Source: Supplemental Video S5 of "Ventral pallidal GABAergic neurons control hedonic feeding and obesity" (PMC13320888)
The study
The authors use optogenetics, calcium recording and cell ablation in mice to test what GABAergic neurons of the ventral pallidum (VP), a forebrain region, do in feeding.

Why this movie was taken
It is an example of the raw material for single-cell calcium imaging. VGAT-Cre mice received a Cre-dependent virus so that VP GABAergic neurons express the calcium sensor jGCaMP7s (brighter when calcium rises). One-photon images were taken in the living brain through a 0.5 mm GRIN lens coupled to an imaging fibre bundle (Mightex OASIS, 470 nm light). In these experiments, head-fixed mice freely licked a spout for a sweet chocolate liquid (Boost). Single greyscale panel, 301 frames, 400 by 400 pixels; the round edge is visible in the corners. Acquisition was at 20 Hz, and movies were filtered, downsampled to 10 Hz and motion-corrected for analysis; which processing stage and playback speed this file shows is not stated. No clock, scale bar or lick marker is visible in the frames supplied.

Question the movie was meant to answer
Can calcium signals of individual VP GABAergic neurons be seen, and how do they vary across cells and time?

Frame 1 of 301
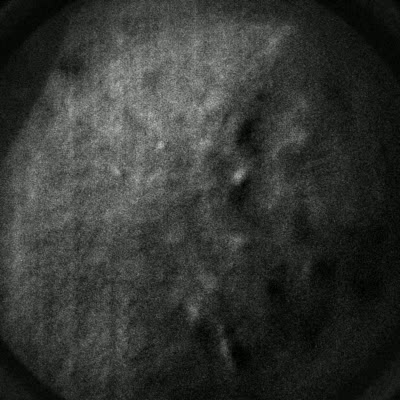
The ventral pallidum's GABAergic neurons sit between the nucleus accumbens, whose inhibitory input restrains them, and targets that include the lateral hypothalamus, ventral tegmental area and lateral habenula [PMC5829073]. In other recordings many pallidal neurons fire steadily at rest, so food or licking can push their activity up or down. Each spike opens voltage-gated calcium channels; calcium binds jGCaMP7s and the cell brightens, then fades over a second or so as calcium is cleared and the slow sensor unbinds it. The experiment asks whether individual cells can be followed this way, and whether they act together or separately, in a mouse able to lick a sweet liquid.

At this moment few neurons stand out. One compact, probably somatic signal lies between two dark gaps near the centre, a smaller spot lies in the brighter tissue beside it, and a few fainter patches are scattered elsewhere. The diffuse glow probably combines out-of-focus cell bodies and neuropil, since one-photon light does not section the tissue. The dark gaps may be blood vessels or fibre bundles lacking sensor. They may instead be hollows left where the resting fluorescence of quiet cells has been subtracted, if this is a baseline-corrected movie. One frame cannot separate high calcium from strong sensor expression, so these bright cells may be active or simply well labelled, and no feeding state can be inferred.

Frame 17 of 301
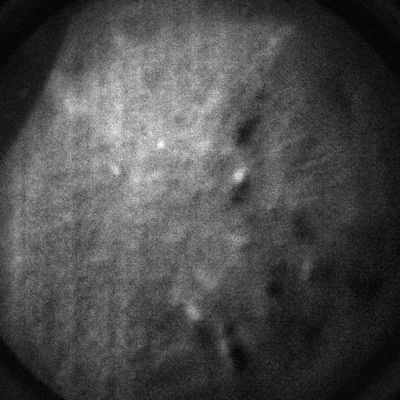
One neuron now separates from the shared signal: the small spot in the brighter tissue probably marks a VP GABAergic cell whose calcium rose. It is weak at frame 6, then gains contrast through frame 12 even as the surrounding tissue and the central cell dim, and stays bright at frame 17. Strong labelling alone would not produce that divergence, so a burst or faster firing is the likelier cause, though a small focus shift could contribute.

The diffuse signal also rises by frame 4, sinks to a low near frame 12 and recovers by frame 17. Its recovery extends further into the middle of the field than the earlier rise, so a uniform change in illumination does not explain it fully. Summed calcium from out-of-focus cells and neuropil is plausible; brain movement or haemodynamics could also contribute. The central cell mostly follows this glow, so its own activity remains unresolved. Without lick times, neither change can be tied to feeding.

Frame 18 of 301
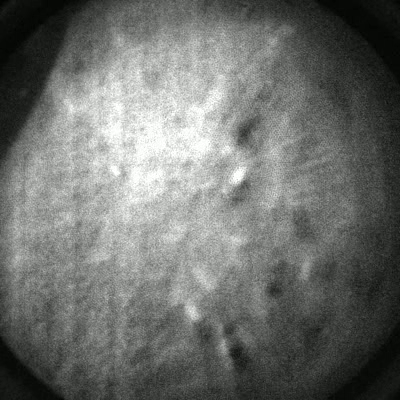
The strongest signal is now shared. Between these two neighbouring frames the glow rises across nearly all the tissue, and the central cell and the fainter patches brighten with it. If many VP GABAergic neurons and their neurites fired together, their out-of-focus jGCaMP7s light would add up this way, and the sensor can begin to rise within tens of milliseconds. In mouse striatum, similar field-wide bursts seen through a GRIN lens were traced to collective firing of labelled neurons [PMC6338468]. A common drive, such as arousal, movement or licking, or a pause in accumbens inhibition, could produce it, but that is a guess.

Synchrony is not proven. Even the dark gaps lighten, which stray light from active tissue, a jump in excitation or a focus shift could all cause. The cells keep their places, so sideways movement explains little, and the surround outside the lens field does not brighten, so a change in display gain does not explain it.

The small spot that had stood apart is lost in near-saturated tissue, so whether its calcium fell is unknown. The central cell is also near saturation, so its own firing cannot be separated from the background.

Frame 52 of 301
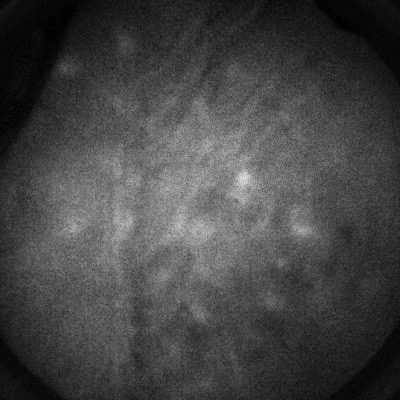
The population glow peaks just after frame 18, subsides, and then returns in several pulses while individual VP GABAergic cells emerge on different schedules. A probable soma to one side of the centre becomes prominent abruptly by frame 28 and is much weaker by 52. The central bright region is strong at 29, 38 to 41 and 48, and the cell below it fades after about 48. At frame 39 the lateral part of the lower field brightens far more than the opposite side, while the pulse at 48 is strongest toward the middle. Firing in different cell groups, each followed by calcium clearance, could produce this staggering.

Tissue movement contributes as much. The cells and the spot at the tissue edge slip sideways together, by up to about half a soma width between frames 23 and 32, and partly back by 38. A long, straight process leading from that spot sharpens by frame 26 and is lost by 52, and the central dark gaps disappear, so the focal depth probably changes too. The process may be one of the long dendrites pallidal neurons are known for, though an axon or a vessel border is possible. Calcium does not remodel anatomy this quickly, so the abrupt arrival of several somata near frame 28 may be cells moving into view rather than starting to fire.

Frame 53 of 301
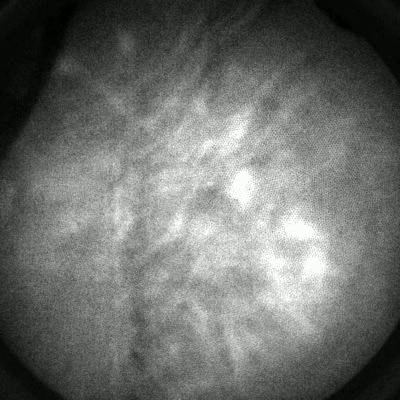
A local group of VP GABAergic neurons now probably carries high calcium together, in the territory that also brightened at frame 39. The central cell and the cell below it brighten strongly, and at least two more probable somata appear beside the latter, in tissue that was among the dimmest one frame earlier. Another elongated patch lights up above the central cell, while the opposite side gains only modestly and the two spots near the tissue edge hardly change. Stronger excitation would scale existing contrast, not reverse it, so this supports cell-specific signals better than the shared rise at frame 18. Near-synchronous bursts from common excitation, or release from accumbens inhibition, could recruit such a subset, though that is a guess.

Firing may not explain everything. Fine strands, probably neurites, also emerge, so a focus shift may have brought new cells into view, although the cells slip sideways very little in this step. The speed of the rise cannot be judged, because the time between frames is not stated. Clipped peaks prevent ranking the cells, and no lick time links them to feeding.

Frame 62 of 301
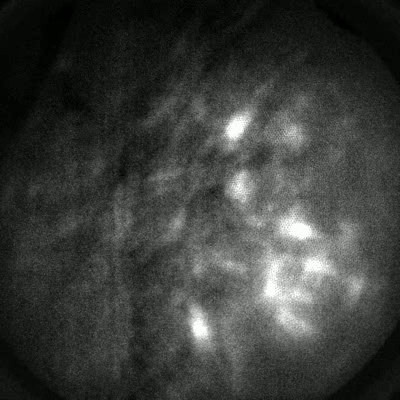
The neurons grouped at frame 53 take part in a much larger, local calcium surge that then subsides into separate cells. At frames 54 and 55 the sensor signal saturates over about a third of the field, around that group, while tissue on the opposite side rises less and falls sooner. The group then dims steadily to frame 62. This fast rise and slower fall fits a near-synchronous burst followed by calcium clearance and jGCaMP7s unbinding; what triggered it is unknown.

The cells do not end alike. A cell below the centre, barely distinct at frame 53, remains bright, as does the elongated cell above the central one, whereas the central cell ends dimmer than it began. Different spike counts or clearance rates could explain this. Dark gaps and most somata hold position, so refocusing explains less here, and frame 53 now looks more like the onset of real activity.

The surrounding glow ends below its starting level. Reduced firing in unresolved cells and neurites is possible, and so is lower excitation. A change in display gain is unlikely, because the surround outside the lens field does not dim with it.

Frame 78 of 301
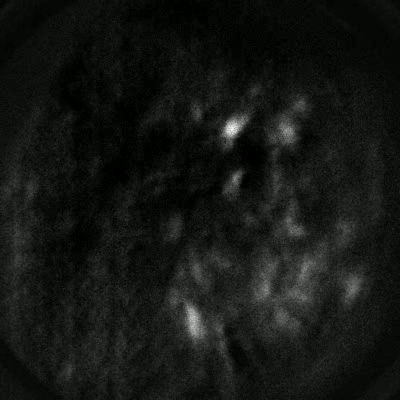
The neurons that surged together are now losing calcium at different rates. The cell below the central one, clipped at frame 62, is among the dimmest by frame 78, and the clustered somata beside it fade too. By contrast, the elongated cell above the centre and the cell near the lower edge stay prominent, while two weaker cells on the same side as the cluster hardly dim. A shared loss of light would not reorder cells like this, so continued firing in some and clearance in others is likely.

The whole-field flash at frames 66 and 67 begins as the cells slip sideways together by a fraction of a soma width, and it is gone by frame 70. Movement or focus therefore probably contributes, and an animal movement that also excites the neurons is possible. The flash adds more light opposite the cluster than in it, so it differs from the surge at 53. The central cell narrows and a dark gap sharpens nearby, as a change of position or focus would produce. The surrounding glow then sinks until patches of tissue are as dark as the surround outside the lens. Resting jGCaMP7s and autofluorescence would not vanish through silence, so a baseline has probably been subtracted; darkness here can simply mean activity near its minimum.

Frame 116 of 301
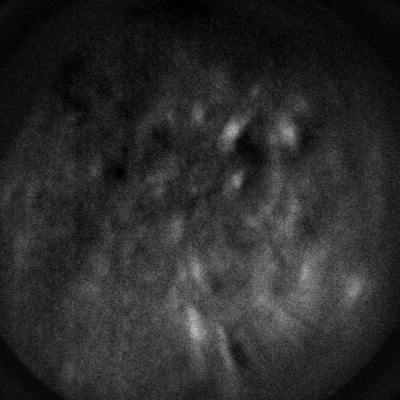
Single VP GABAergic neurons change on partly separate schedules while the local population is quiet, and then the group returns in brief pulses. One soma in the cluster on the lateral side of the lower field fades by frame 84, re-emerges by 88, peaks near 97 and is nearly lost in the glow by 110 to 113. The elongated cell mostly declines over the same time. Around frames 94 to 97 a small shared rise lifts most cells, including a small cell above the elongated cell's neighbour, so brief bursts in individual cells ride on a weaker common signal.

The glow then returns as pulses near frames 104, 109 and 116, each strongest in the lateral part of the lower field, not as a steady build-up. Between them it falls most of the way back within a few frames. The elongated cell gains much less during the first two, so a simple rise in excitation fits poorly. Repeated calcium rises in out-of-focus cells and neurites of that territory are more plausible here than for the frame 67 flash, though haemodynamics could contribute. The middle of the field is darker near frame 100 than the surround outside the lens, so a baseline has been subtracted and each pulse looks larger than its true fractional change. The central cell's partial recovery may only reflect this glow, and nothing shown links it to licking.

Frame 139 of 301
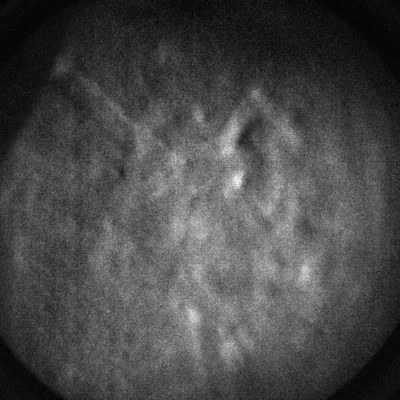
The central VP GABAergic neuron probably gains calcium while its neighbours lose it, but a changing focal plane is mixed into that contrast. Its soma stands out more by frames 129 to 133, dips at 135 to 137 and is bright again at 139. The elongated cell above it stays prominent to frame 127 and then fades, as do the cell across the dark gap and the one at the lateral edge, even though the surrounding glow is higher than at 120. Separate firing histories would give this divergence.

Focus could too: the straight process and its spot at the tissue edge return by frame 131, and the dark gaps shrink or change outline. Reappearing in nearly the same place, the process is a stable structure, perhaps a dendrite or a vessel border, re-entering focus.

The glow falls sharply between frames 116 and 118, climbs in pulses to its highest level at 130, declines to 138 and then rises again at 139. The first drop is shared by cells and tissue and takes only two frames, but without a known frame interval its speed cannot separate calcium from excitation. The rise to 130 is strongest in the middle of the field, unlike the lateral pulses before 116, so the glow probably sums different groups of unresolved cells and neurites.

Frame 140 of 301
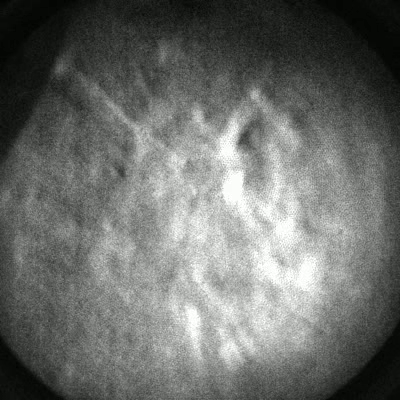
A local group of VP GABAergic neurons probably surges in calcium together again, in much the same territory as at frame 53. In one step the central cell and the soma on the lateral side of the lower field clip. A soma between them, barely distinct from the tissue at 139, becomes one of the brightest, while the opposite half gains only modestly. Excitation alone would scale existing contrast; this adds new sources. The dark gaps and the straight process hold position, so a focus shift explains less than it could at 53.

Thin strands also brighten, one leading from the central cell toward the group and one tapering from the cell near the lower edge. Calcium entering dendrites during strong bursts could reveal them. The recurrence suggests these cells share an input, perhaps common excitation or release from accumbens inhibition.

The modest rise elsewhere may be scattered light, neuropil or some added excitation. The central signal broadens downward, so two overlapping cells may contribute. The step continues the rise that began at 139, so the group is probably recruited over at least two frames, and no lick times are available.

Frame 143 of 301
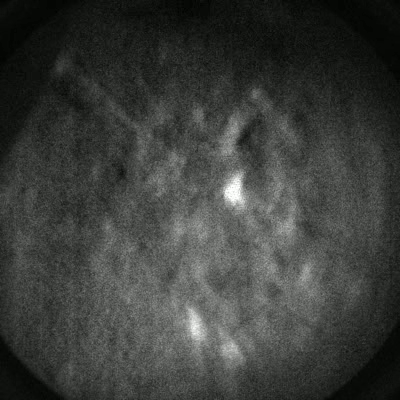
The VP GABAergic group that brightened together at frame 140 now splits, with the central neuron outlasting its partners. The lateral soma and the one between them sink almost into the tissue by frame 142, while the central soma stays clipped to 142 and is still by far the brightest at 143. Clipping may exaggerate that persistence, but the small cell beside the one near the lower edge, dimmer than the lateral soma at 140, now outshines it. Shared dimming would not reverse that order, so longer firing or slower calcium clearance in some cells is likely. The strands near the central cell and the lower-edge cell fade too, as expected if dendritic calcium clears quickly from thin processes, though less scattered light could also hide them.

The dark gaps and straight process hold position, arguing against much refocusing. The lateral territory loses the most light, but the opposite side falls as well, as it would if much of its rise at 140 was neuropil calcium or light scattered from the active group. A small part could still be changed excitation.

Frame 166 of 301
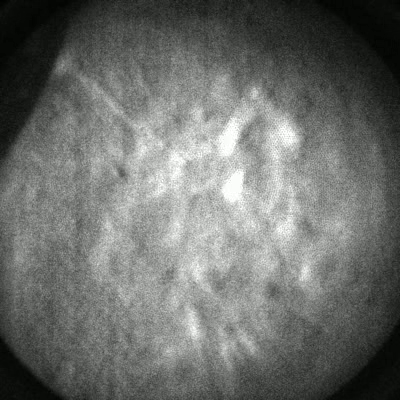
The lateral VP GABAergic group surges again at frame 151, and a different set of neurons probably gains calcium by frame 166. At 151 the lateral territory more than doubles while the opposite side rises about half as much again, and the central cell and the cell near the lower edge clip. The strands beside them stand out again between 149 and 153. By 155 the group has subsided, leaving the central and lower-edge cells bright.

At 166 the lateral group no longer leads. The elongated cell above the central one, faint at frame 162, now clips, and a cell across the dark gap, barely distinct before, becomes one of the brightest. The cell near the lower edge gains far less than it had at 151, and its small neighbour is reduced to faint strands. Shared illumination would not reorder cells this way, so the two bursts probably drew on partly different inputs.

The central neuron stays the brightest until frame 162, consistent with sustained firing or strong labelling; clipping hides any further rise. The rise from 162 to 166 is also broad, reaching most of the tissue, so out-of-focus cells and neurites or some added excitation probably contribute. A small sideways slip accompanies its start at 165, so focus may have changed as well.

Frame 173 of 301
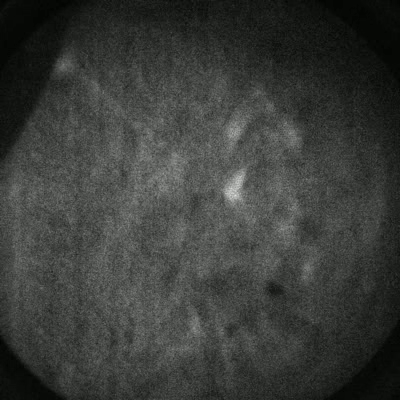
The VP GABAergic cells that led at frame 166 lose their lead, while the central neuron keeps the strongest signal. The elongated cell and the one across the dark gap fall sharply by frame 168, when the central soma is still near clipping. A second pulse at 171 is strongest in the lateral part of the lower field, where the soma nearly regains its earlier brightness, while those two cells recover only partly. The lateral territory that surged at 140 and 151 therefore probably fires again, apart from the set that led at 166. The central cell either fires longer or simply carries more sensor.

Part of the change is shared. Cells and tissue peak at 167, sink to 169, rebound by 171 and are darkest at 173. Widespread neuropil calcium could do this, and changing excitation could add to it. The straight process blurs from 171 while its spot at the tissue edge persists, so focus probably shifts too. The brief lead of the cells at 166 fits a short burst, though some of their contrast may have come from the shared brightening.

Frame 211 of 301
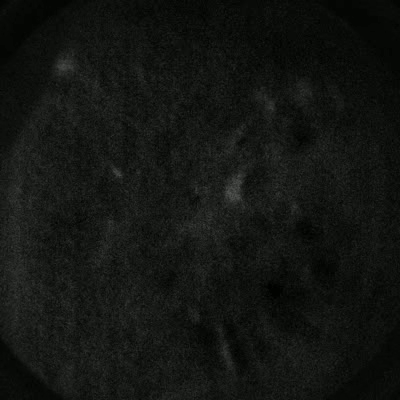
The lateral VP GABAergic territory surges briefly once more at frame 183, and the central neuron's lead then proves temporary. At 183 that territory about doubles while the opposite side gains less than half, and two frames later the surge is gone. As the tissue dims, the elongated cell strengthens relative to the central one and about matches it by frame 198. By 211 the central soma has partly recovered while the elongated cell is nearly lost. Strong labelling alone would not produce that exchange, so separate firing and calcium clearance are plausible, and this weakens my suggestion at frame 173 that extra sensor could explain the central cell's lead.

Focus competes with that reading: the straight process is visible from 179 to 192 and is lost by 198, dark gaps sharpen, and the central soma narrows, then broadens again. A compact spot that appears on the process's side of the tissue by 198 could therefore be an active cell or neurite, or one newly in focus.

The glow sinks after 183 but keeps pulsing weakly, near 196 to 199 and again at 208, where it is strongest around the middle of the field. In the dim intervals the lateral territory becomes the darkest tissue, so less activity there is a likelier cause than lower excitation alone.

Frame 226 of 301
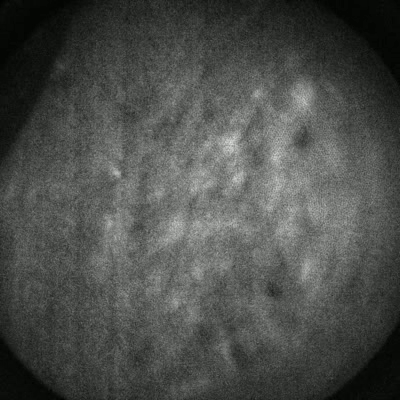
A small, changing set of VP GABAergic neurons probably gains calcium before a broad signal swamps them. By frame 221 a source emerges just above the central soma and another near the lateral edge. The lateral one weakens by 223 and is no longer distinct at 226, while the upper one stays prominent and a cell farther up the lateral side strengthens from 223. These staggered changes fit separate firing histories, with the central neuron now only one of several comparable sources.

Most of the brightening comes between 223 and 226 and is diffuse, unlike the local group surge at 53. jGCaMP7s can rise that quickly, so widespread firing in out-of-focus cells and neurites is possible, but higher excitation would also lift the whole field. Focus probably shifts too: the tissue-edge spot fades as the glow rises, and some dark gaps vanish.

The compact spot noted at 198 persists throughout, making a stable labelled structure likelier than a brief burst.

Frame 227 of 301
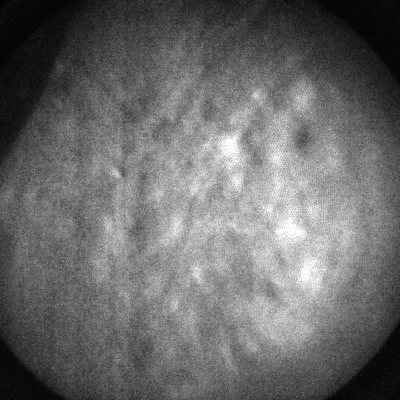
A local group of VP GABAergic neurons probably surges in calcium again, strongest as before in the lateral part of the lower field. In this step two somata there go from modest patches to near clipping, and a broad glow appears below them, probably from cells or neurites out of focus. The source just above the central soma also clips.

Recruitment is selective: the cell farther up the lateral side, among the brightest at 226, gains no more than its surroundings and is overtaken, and tissue on the opposite side rises only modestly. Higher excitation alone would not reorder cells this way. This territory has now surged repeatedly, at 39, 53, 140, 151, 171 and 183 among others, which strengthens the case that its neurons share an input, though whether it is excitation or release from inhibition remains a guess.

The cells slip very little in this step, but focus may contribute, since the compact spot loses contrast and a dark gap between the lower cells partly fills in, although scattered light could fill the gap too. The diffuse rise that began near 223 comes first, so the group may be joining activity already building in the wider field.

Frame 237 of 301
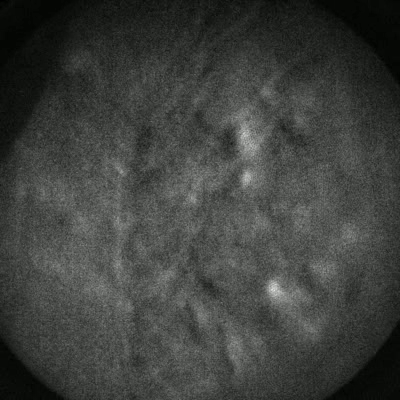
The local surge peaks at frame 228 and subsides, and VP GABAergic firing probably passes to another cell. The two lateral somata that led at frame 227 stay bright at 229, weaken by 230 and are nearly level with the tissue by 232, even though the surrounding glow rises between those last two frames, mostly on the opposite side. Falling while the background climbs fits calcium clearance and jGCaMP7s unbinding better than dimmer light, which supports the burst reading of frame 227.

A cell below that group, at the end of the patch of glow seen there earlier, is only diffuse at 234, then clips at 235 with an elongated extension, perhaps a dendrite, while its neighbours change little. A late burst is likely, but its sharpening outline suggests focus contributes. The source above the centre and the smaller one below it fade by 230 and return by 231 to 232, displaced sideways by about half a soma width, and the cells slip further near 235. This real tissue movement clouds their firing, because a shifted image can bring different cells into view.

By 237 cells and tissue darken together. The glow on both sides falls, which lower excitation or the end of widespread neuropil activity could explain. The late cell remains among the brightest.

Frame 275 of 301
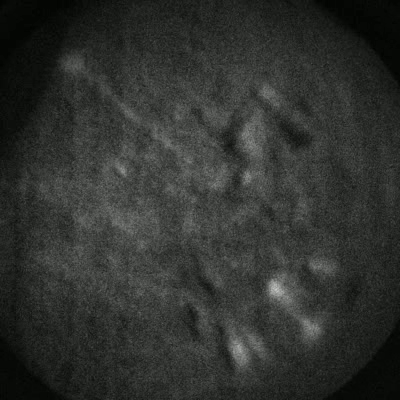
A lateral group of VP GABAergic neurons probably falls quiet, then gains calcium together again. The cell that led at frame 237 fades by 243 and is nearly lost by 250; its territory stays the darkest tissue even as glow returns opposite at 253 to 256. Between 272 and 274 that cell, two neighbours and the pair near the lower edge brighten strongly, while the opposite side gains little, and the group is already dimming at 275. The central cell gains only modestly, unlike at 53 and 140, so membership of this group varies. The cells shift slightly during this rise, so movement may add to it, but it does not explain sources that brighten many-fold.

The tissue moves in steps. The cells slip back by 240, and between 251 and 252 the whole pattern jumps sideways by about half a soma width in one frame. Dark hollows then appear at sites that bright cells had occupied before. That is expected if a fixed baseline image is subtracted from shifted tissue, so these gaps are probably shadows of labelled cells and not vessels.

The elongated extension I called a possible dendrite at 235 now ends in a second compact source, so it may be two cells, or neurites joining them. A patch opposite stands out at 240 to 256 on both sides of the jump and then fades, so it may be another cell with a long bout of firing.

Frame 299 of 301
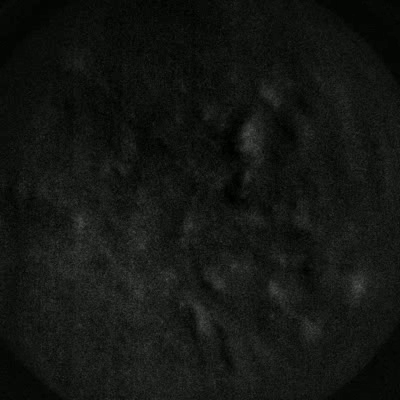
The lateral VP GABAergic territory surges again, with altered membership. The cell that led at frame 275 drops below the lower-edge cell by 279, suggesting its calcium cleared faster, and by 283 the whole territory is almost black, as expected near minimal activity in a baseline-subtracted image. From 284 to 286 it brightens more than twentyfold in the displayed signal, while the opposite side rises about threefold. A source beside the dark gap, barely visible at 275, becomes the brightest. So lopsided a rise fits population calcium much better than excitation, although blurred somata suggest that focus contributes.

The surge declines more slowly than most, and has largely subsided by 291. At 299 a compact source stands out near the lateral edge, where tissue was dark at 275, while the lower-edge pair is faint. This exchange fits a cell starting to fire, or one entering focus. The two linked sources return in place, so they are probably stable structures.

Individual cells can thus be seen, with partly shared, partly separate signals, but nothing here ties them to licking.

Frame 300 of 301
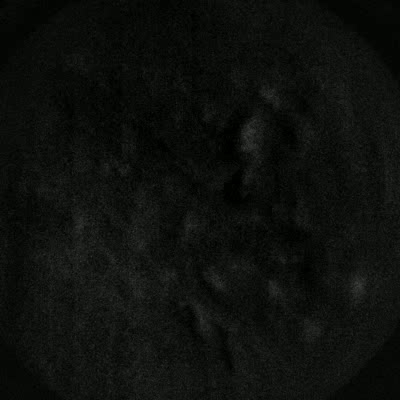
No VP GABAergic neuron clearly starts a calcium event in this single-frame step. The cells and the tissue around them dim together, while the elongated source between the upper dark gaps, the lateral-edge source and the group in the lower field keep their places. The loss is not quite uniform: the lateral part of the lower field loses nearly half its displayed signal, the opposite side and the lateral-edge source only about a third. The surround outside the lens does not change, so display gain is not the cause. Declining calcium in unresolved cells and neurites and lower excitation both remain possible, and subtraction of a baseline makes a small fall look large.

The lateral-edge source survives the shared dimming, so its appearance at 299 was not just single-frame flicker, though this cannot separate a firing cell from one brought into focus. A faint elongated signal persists beside the dark gap near the lower edge in both frames.

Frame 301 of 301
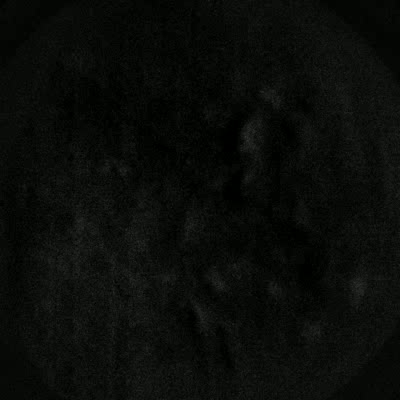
The VP GABAergic neurons show no distinct new calcium event in this last step. The same sources, including the elongated one between the upper dark gaps, the lateral-edge one and the lower-field group, persist in place as cells and tissue dim together for a second frame. The lateral-edge source again keeps more of its signal than the lower-field group and the elongated signal beside the dark gap, though differences this small in so dim an image are weak evidence. Falling neuropil calcium or lower excitation could cause the shared loss; they cannot be separated here. Because the lateral-edge source lasts through both steps, it is a real structure, though firing and focus remain unseparated.

Across the movie, individual cells can be resolved, and their changing order suggests partly independent firing, with repeated surges in the lateral lower territory hinting at shared input. The whole-field swings are ambiguous, because unresolved neuropil activity, excitation and tissue movement are mixed in, and without lick times no signal here can be assigned to feeding.

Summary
VP GABAergic neurons combine inhibition from the nucleus accumbens with other inputs and shape downstream feeding and reward circuits. Their spikes admit calcium, and jGCaMP7s reports it with a fast rise and slower fall. At frame 1 few cells stand out. A group on one side of the lower field (called lateral in my notes, though anatomical orientation is unknown) brightens at 39 and abruptly with the central cell at 53, saturates by 54 and 55, and separates into individual cells by 62 and 78. The same territory surges again many times: in small pulses at 104 to 116, then at 140, 151, 171, 183, 227 to 228, 272 to 274 and 284 to 286. A different set leads at 166, and other pulses are broad or strongest elsewhere (18 to 19, 48, 130, 223 to 226). Between surges, cells trade the lead, as the central and elongated cells do between 183 and 211. The tissue also slips sideways in steps, by up to about half a soma width (23 to 38, 66, 231 to 240, 252), which changes which cells are seen. Parts of the field fall below the brightness of the surround outside the lens, so a baseline has probably been subtracted; near-black tissue then means signal near its minimum, and several dark gaps are probably shadows of labelled cells.

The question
Partly answered. Individual sources, probably somata, can be resolved: frame 62 shows several at once and 143 shows the central cell outlasting its partners. Their signals vary between cells, since the order of brightness changes (62 to 78, 143 to 166, 227 to 237), which shared illumination alone would not produce. They are also partly shared, in the repeated surges of one territory. The whole-field swings are not caused by display gain, because the surround outside the lens does not follow them, and their spatial pattern differs from event to event, so one uniform change in excitation cannot explain them all. Their speed does not settle it: most local surges fall as fast as the whole-field swings, and the time between frames is not stated. The movie does not give clean single-cell traces: one-photon background, clipping, movement and focus shifts remain mixed in, so brightness cannot be read as firing rate. Without a clock or lick times, kinetics and any relation to feeding are untested.

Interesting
1. Neurons in one territory surge together repeatedly (39, 53, 140, 151, 171, 183, 227, 274, 286), with closely similar spatial patterns. They may share excitation or release from accumbens inhibition. Confidence is moderate, because scattered light inflates synchrony. Two-photon imaging, or background-subtracted correlations beside a calcium-insensitive fluorophore, would test synchrony; silencing accumbens terminals would test the source.

2. Group membership changes: the central cell joins strongly at 53, 140 and 151 but only modestly at 274, and other cells lead at 166. Overlapping ensembles could carry different information, such as licking, movement or arousal. Confidence is low to moderate, given focus shifts and sideways movement. Longer recordings aligned to licks and face or body video, with focus monitored, would show whether membership follows behaviour.

3. Some bright pulses begin as the tissue slips slightly sideways (38, 48, 66, 139, 165), while other slips bring little brightening (238, 252). The mouse's own movement, perhaps licking, may both shift the brain and excite these neurons, or the shift may simply alter the image. Confidence is low. Lick times and a calcium-insensitive label in the same cells would separate the two.

4. Thin strands near the central and lower-edge cells brighten with their somata at 140, fade by 143 and stand out again at 149 to 153. Calcium may enter dendrites during strong bursts. Confidence is low, since scatter or focus could reveal them. A sparse structural label with two-photon imaging of soma and dendrite would decide.

